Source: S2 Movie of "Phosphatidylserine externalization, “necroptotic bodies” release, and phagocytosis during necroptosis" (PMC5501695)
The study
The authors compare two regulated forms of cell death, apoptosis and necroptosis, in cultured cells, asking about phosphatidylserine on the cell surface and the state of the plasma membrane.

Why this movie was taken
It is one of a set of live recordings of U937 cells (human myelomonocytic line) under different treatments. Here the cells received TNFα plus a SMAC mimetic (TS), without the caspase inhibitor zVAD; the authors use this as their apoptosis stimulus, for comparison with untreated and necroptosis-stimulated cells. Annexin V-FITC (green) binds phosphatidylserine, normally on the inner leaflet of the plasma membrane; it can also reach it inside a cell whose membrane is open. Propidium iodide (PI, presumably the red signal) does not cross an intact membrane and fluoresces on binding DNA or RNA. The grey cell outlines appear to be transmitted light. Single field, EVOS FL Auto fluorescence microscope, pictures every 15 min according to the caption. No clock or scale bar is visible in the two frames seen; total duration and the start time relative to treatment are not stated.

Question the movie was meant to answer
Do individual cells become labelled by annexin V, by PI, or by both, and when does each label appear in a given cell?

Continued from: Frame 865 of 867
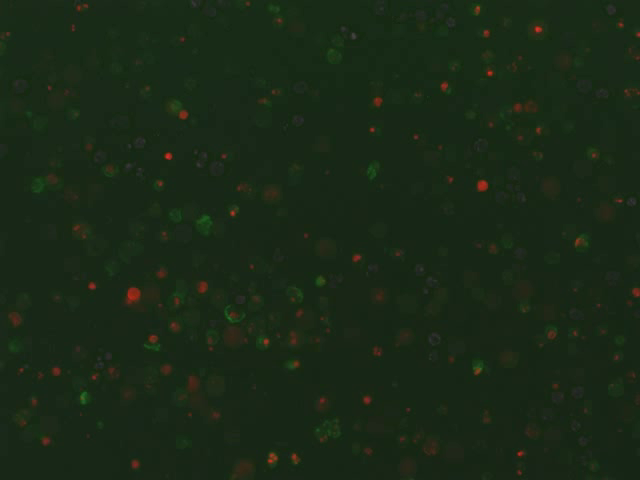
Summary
In U937 cells, TNFα plus SMAC mimetic is known to drive RIPK1–FADD–caspase-8 signalling. Executioner caspases then dismantle the cell and disable PS asymmetry, and uncleared corpses eventually leak. Only the later stages are visible here. Each picture is held for about five frames, so at 15 min per picture the movie spans about 43 h.

Up to about frame 133 (6.6 h), most cells stayed round and unlabelled, beside a few corpses present from the start; one cell broke up within the first hour or so. Scattered cells were fragmenting by 171 (8.5 h), and many had done so by 271 (13.5 h), mostly without clear label. Annexin V was clear on one fragment cluster by 381 (19 h). Annexin V-positive discs about twice as wide as intact cells then appeared, took up PI and collapsed, the first by about 445 (22 h), others at 525–665 (26–33 h). By 849–865 (42–43 h), PI-positive remains were widespread, though some cells were still unlabelled. Death was unsynchronised, as expected if each cell crosses its caspase threshold independently.

The untreated movie keeps a crowd of round cells to the end without this wave of fragmentation, but it too gains some annexin V- and PI-positive cells and a few swollen discs, so part of the labelling is ordinary culture death. With zVAD added, cells mostly stay whole and gain a compact PI-positive nucleus, often within an annexin V rim.

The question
Partly answered. Individual cells show annexin V alone, PI alone or both. In the early and middle parts, annexin V came first wherever a cell could be followed. One unfragmented round cell had a faint annexin V rim from about frame 270 and gained PI abruptly about five hours later (371–377). A swollen disc was annexin V-positive by 361, gained PI by about 405 and collapsed at 431–445. Three discs near the largest PI-positive corpse were annexin V-positive before gaining PI around 491–505 and collapsed at 525–529, 559–565 and 615–619. This fits PS exposure on a sealed membrane, then secondary necrosis.

There are exceptions. One unlabelled cell became brightly PI-positive at 705–709 with no detectable annexin V, and several late swollen cells filled with PI with little annexin V. By the end only about a fifth of PI-positive objects also carried detectable annexin V. Fading annexin V signal may explain some of this. The order is unknown for corpses present at frame 1 and for cells that drifted or settled into view.

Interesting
1. Cells fragmented before detectable annexin V binding (from the first hour to about 381). Blebbing may precede substantial PS exposure, or binding may be too weak to see. Confidence: moderate for the order of detection, low for true PS timing. Test: combine a caspase-3 reporter with a brighter PS probe, such as lactadherin C2, at higher magnification.

2. Some dying cells ballooned, one after first fragmenting, then collapsed within about 15 min; in one, diffuse PI vanished at collapse while others kept a PI spot. This suggests osmotic swelling and rupture. In other cells, swelling triggers NINJ1 oligomerisation [PMC10657445]; gasdermin E looks less likely, because it was dispensable for secondary necrosis in THP-1 monocytes [PMC6288192]. Cells that took up PI without fragmenting could instead be necroptotic escapees from caspase-8. Confidence: high for collapse, moderate for swelling, low for mechanism. Test: delete NINJ1, add osmoprotectants or necrostatin-1s, and measure LDH release.

3. One annexin V-positive cell kept its label for the whole movie. It showed no PI above background for roughly the first 20 h, then only a weak tint from about frame 530 (26 h) that hardly grew. It could have sustained membrane repair, for example by ESCRT-III, or hold little nucleic acid to stain. Confidence: high for persistence, moderate for the tint, low for cause. Test: follow calcein retention and a nuclear dye in such cells, with and without ESCRT-III inhibition.

